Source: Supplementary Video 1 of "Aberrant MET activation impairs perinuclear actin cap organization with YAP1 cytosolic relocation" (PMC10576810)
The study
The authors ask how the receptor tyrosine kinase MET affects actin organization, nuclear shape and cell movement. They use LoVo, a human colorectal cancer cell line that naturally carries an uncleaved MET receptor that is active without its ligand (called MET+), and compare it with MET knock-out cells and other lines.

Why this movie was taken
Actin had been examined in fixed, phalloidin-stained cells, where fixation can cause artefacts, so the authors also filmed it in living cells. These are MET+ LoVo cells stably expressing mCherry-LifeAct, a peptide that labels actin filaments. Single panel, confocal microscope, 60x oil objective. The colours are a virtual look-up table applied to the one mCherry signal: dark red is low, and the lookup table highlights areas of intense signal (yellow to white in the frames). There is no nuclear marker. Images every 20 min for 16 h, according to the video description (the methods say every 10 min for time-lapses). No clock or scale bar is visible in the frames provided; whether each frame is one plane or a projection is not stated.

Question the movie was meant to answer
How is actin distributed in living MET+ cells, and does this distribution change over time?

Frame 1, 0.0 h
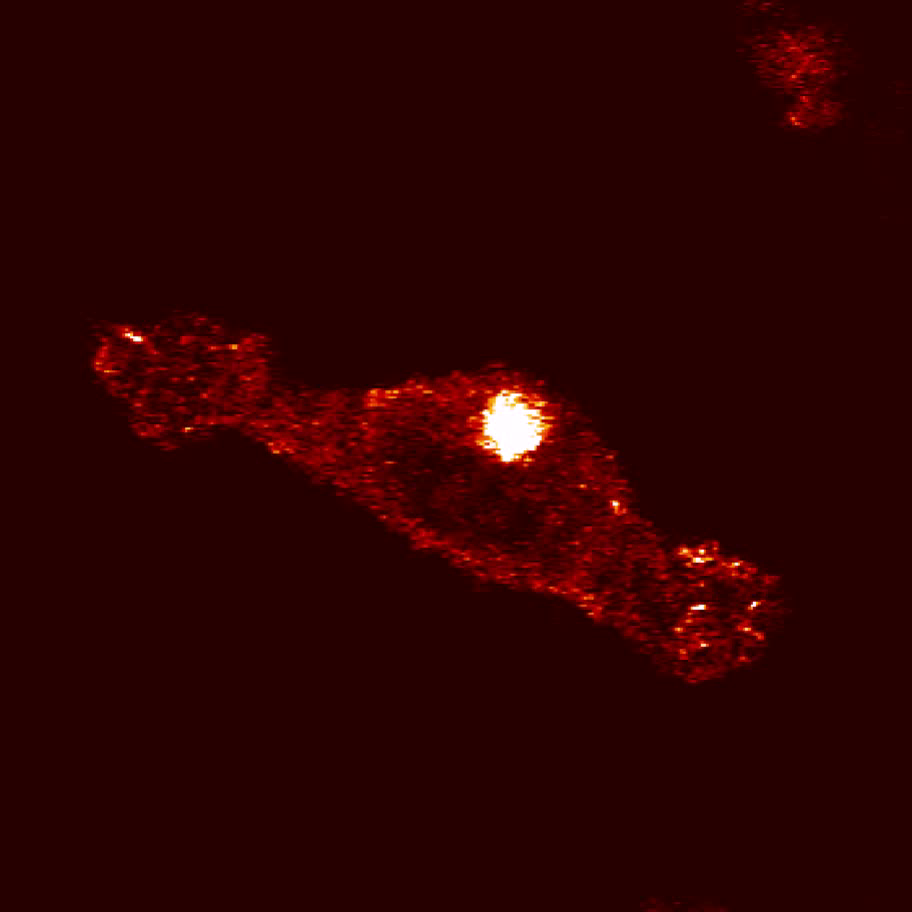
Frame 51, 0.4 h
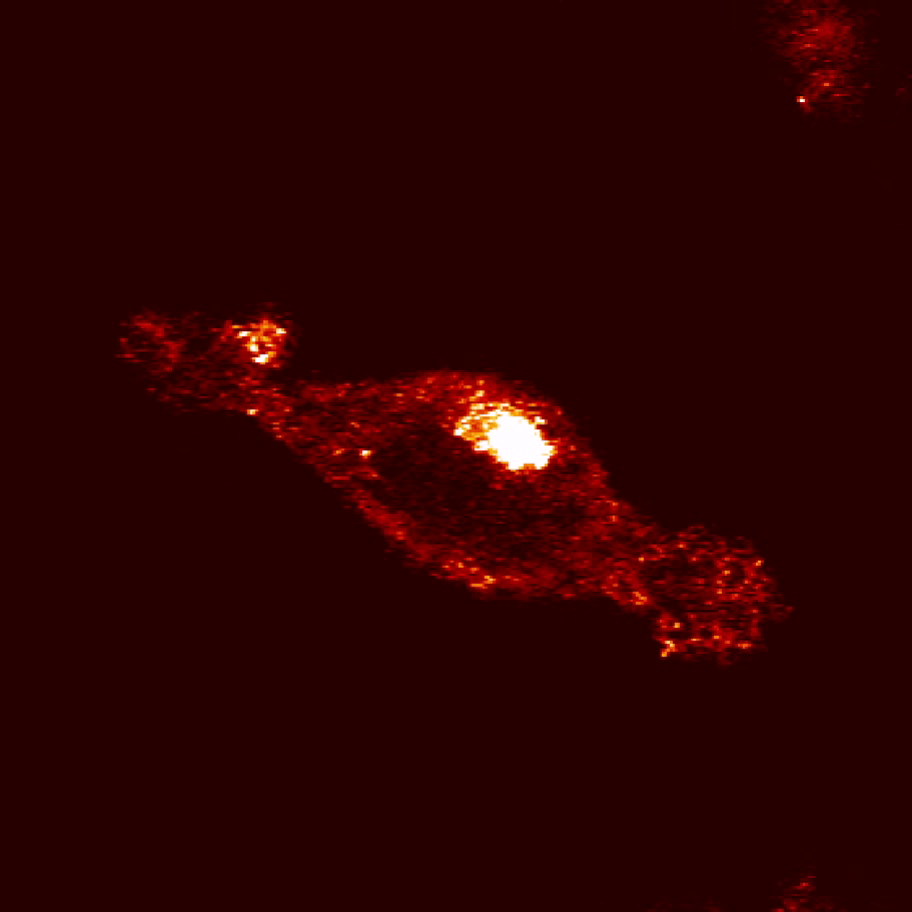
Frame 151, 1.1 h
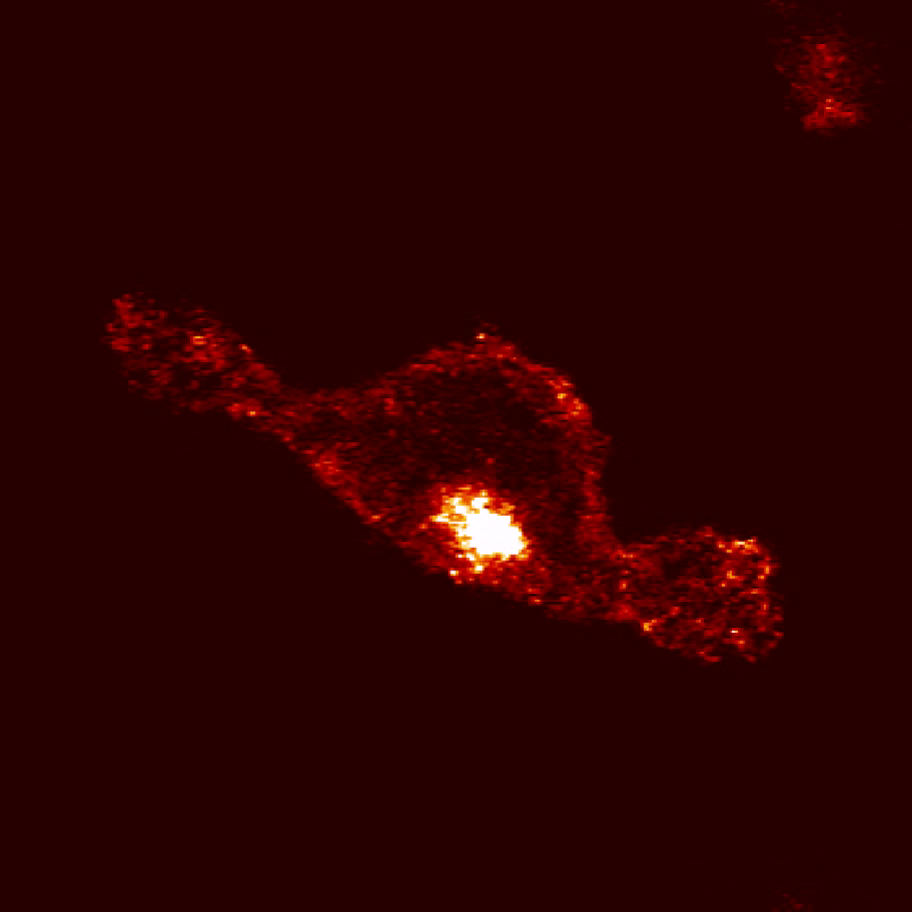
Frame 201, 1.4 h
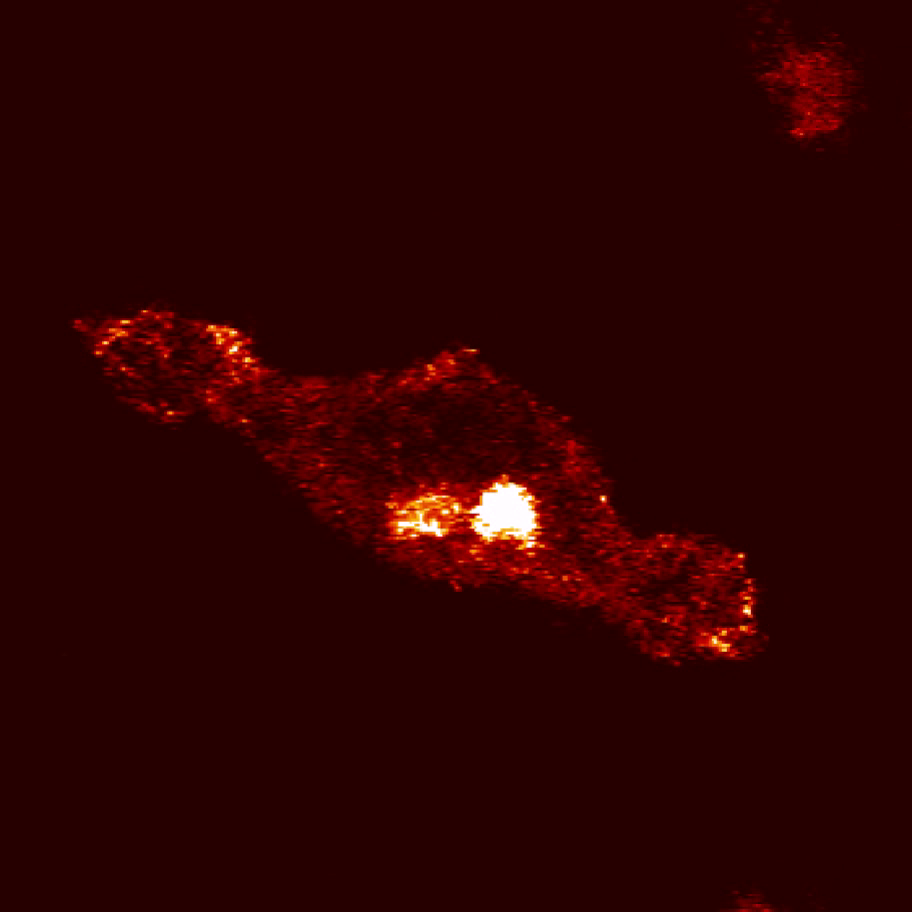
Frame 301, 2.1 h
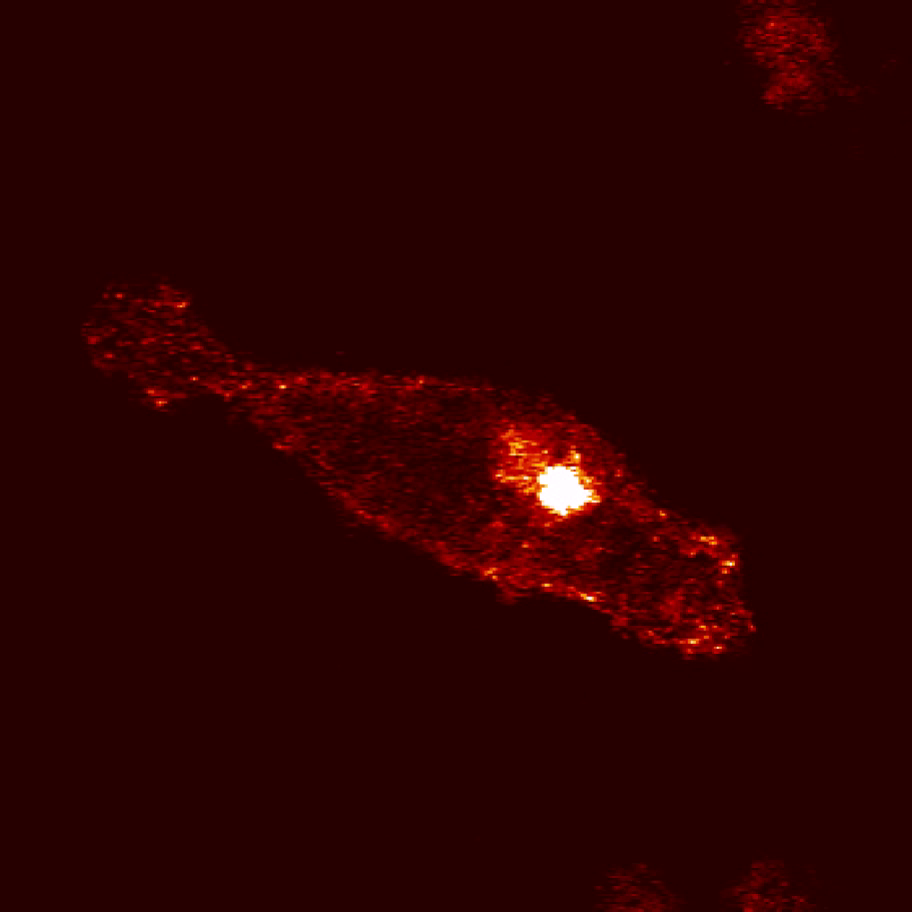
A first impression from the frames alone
The flank-to-flank exchange looks quasi-periodic, with a cycle of about 2 to 3 h. The notes call the crossings episodic. Read together, the contact sheets and kymograph suggest a rhythm. The store arrives on the flank it started from at about 1.8, 4.7, 6.4, 8.9, 11.0 and 13.3 h. It arrives on the opposite flank at about 0.7, 3.1, 5.7, 8.0, 9.6 and 12.3 h, and again at 16.0 h. Successive returns to one flank are mostly 1.7 to 2.9 h apart. The rhythm continues while the saturated core shrinks several-fold, so the amount of LifeAct in the store probably does not set it. The last stay, from about 13.3 h to at least 15.5 h, is the longest. A body slung between two anchored ends could roll and recoil like a torsional spring, or cortical contractility could oscillate; both are guesses. Random two-state switching with a minimum dwell could look similar in so few cycles, and 20 min sampling could miss short visits.

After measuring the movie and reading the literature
Cancer cell body appears to roll back and forth
In one filmed colon cancer cell, a clump of actin inside, a particle on the outside and the nucleolus changed sides together 13 times in 15 hours, roughly a two-hour cycle, which suggests that the middle of the cell rolls about its long axis; whether it rocks or makes complete turns is not settled.

Limits first. This is one cell, with no z-stack and no nuclear marker, so rolling is inferred. Complete one-way turning failed its overall test. In the other MET+ movie that I measured, the patch did not change sides for about 6 h (Supp. Video 3).

The first reader's observation holds. The file contains 46 time points, 20 min apart by the clock labels in Supp. Fig. 3a, so it lasts 15 h. The bright store changed flank 13 times. Twelve complete stays averaged 70 min, and returns took 100-180 min. Spectra peak near 2 h, beyond an AR(1) null, and memoryless switching fits poorly; random switching with a minimum stay fits well. 'Quasi-periodic' is fair; 'clock' is not.

The brightfield version, Supp. Video 2, adds what the actin channel hides. A round particle outside the cell lies near the store in all 46 time points and changes flank with it at all 13 crossings, the store sometimes one frame earlier. Across the axis the two correlate at 0.95. The nucleolus, marked in 37 time points, tends to lie opposite (r -0.69, or -0.44 when detrended). An outside object, an inside store and a nuclear landmark therefore move in concert. Rolling of the middle of the cell is the simplest account. Flow of the cortex with passive displacement of the nucleus remains possible, and the force and any role of MET are untested.

Does it rock or turn? The particle's brightness may report height, but this is uncalibrated. In tp15-38, a block picked after looking, all four crossings one way are dark, while of four the other way two are bright and two mixed (p 0.029), as turning would give. Against it: over all 13 crossings direction does not predict brightness (p 0.39), whole-movie circulation is not significant (p 0.10-0.36), all six views of the particle over the cell are bright, so no passage beneath was ever imaged, and the last crossing runs the opposite way. I give complete turns 35%. Neither turning nor the reader's torsional recoil is established.

The paper says the structures are 'continuously rotating around the nucleus' and its Supp. Fig. 3a shows the particle without comment. In the passages read it gives no period or bodily rolling. The nearest known case is the fish keratocyte, whose surface beads and nucleus rotate together with the cell body (review opened). What is left as new is a roughly two-hour version in one slow-moving human cancer cell. Surface beads, a nuclear marker and z-stacks every 1-2 min in many MET+ and knock-out cells would decide it.

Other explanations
1. Store and nucleus rotate inside a still surface (source paper's wording). Against: the external bead moves with the store at 13 of 13 crossings. About 10%.

2. Cortex alone flows or caps, carrying store and bead, and the bulky store pushes the nucleus aside. For: nucleolus correlation is only moderate and could be displacement. Not excluded; needs a nuclear marker. About 25%, a variant of moving surface plus store.

3. Rocking back and forth over the top, without passing below. For: 6 of 6 over-body views bright; 2 of 13 crossings bright from U to L, including the last. Against: 6 of 13 crossings dark in both flanking frames (4, 8, 12, 15, 22, 27, 34 give 7 of 13 with tp4 and tp12 included, in both directions). A quick flip between two low flank positions within 20 min would also give dark flanking frames. About as likely as complete turns; a mixture is possible.

4. Random switching. Memoryless form disfavoured (P 0.006-0.04); regular undersampling keeps a two-state Markov process geometric. Minimum-stay form fits.

5. Stage focus drift as source of bead brightness: correlation with body sharpness and brightness weak, r -0.23 and -0.24 (p about 0.11-0.12), so unlikely but not ruled out. Splices or display artefacts: two channels and figure clock labels agree.

6. The bead is a cell protrusion rather than debris. Possible; surface motion would still follow.

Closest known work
Nearest opened: PMC12582641 (passages read), review of keratocyte cell-body rotation citing Anderson et al. 1996: surface beads, cytoplasmic particles and nucleus rotate together in a rugby-ball-shaped body, probably driven by stress fibres. Same: outside, inside and nucleus move together about a long axis. Different: migrating fish cell with persistent rotation; here one human cancer cell, little net displacement, roughly 2 h cycle, off-centre actin patch, at least one apparent reversal. Those features in one cell are all that is left as new.

PMC10576810 (source, passages read): patch said to rotate around the nucleus.
PMC13538037 (passages read): soma-initiated actin oscillation in neurons, waves into neurites, not rolling.
PMC2120980 (Anderson 1996): tried, not in the open collection.
PMC6050267 (abstract opening only): keratocyte stress fibres turning as a wheel.
PMC9943890 (abstract opening only): collective rotation of T84 colonies, multicellular.

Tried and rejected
LifeAct-only mask and principal axis failed after about tp30 through fading; replaced by brightfield mask, fixed 25-degree axis and bead marked by eye. One-way turning over the whole movie: not supported (p 0.10-0.13, 0.36; crossing test p 0.39). Rigid store lead: store already at or past the midline before the bead crosses at only 4 of 13 crossings, all with dark bead, one of them in the opposite direction. Early block tp0-15 shows no lead (0.03). Repeat in Supp. Video 3: none. Strict clock: not established. Bead and nucleolus marks were not blind; the nucleolus was marked in 37 of 46 tp, the rest being unclear.

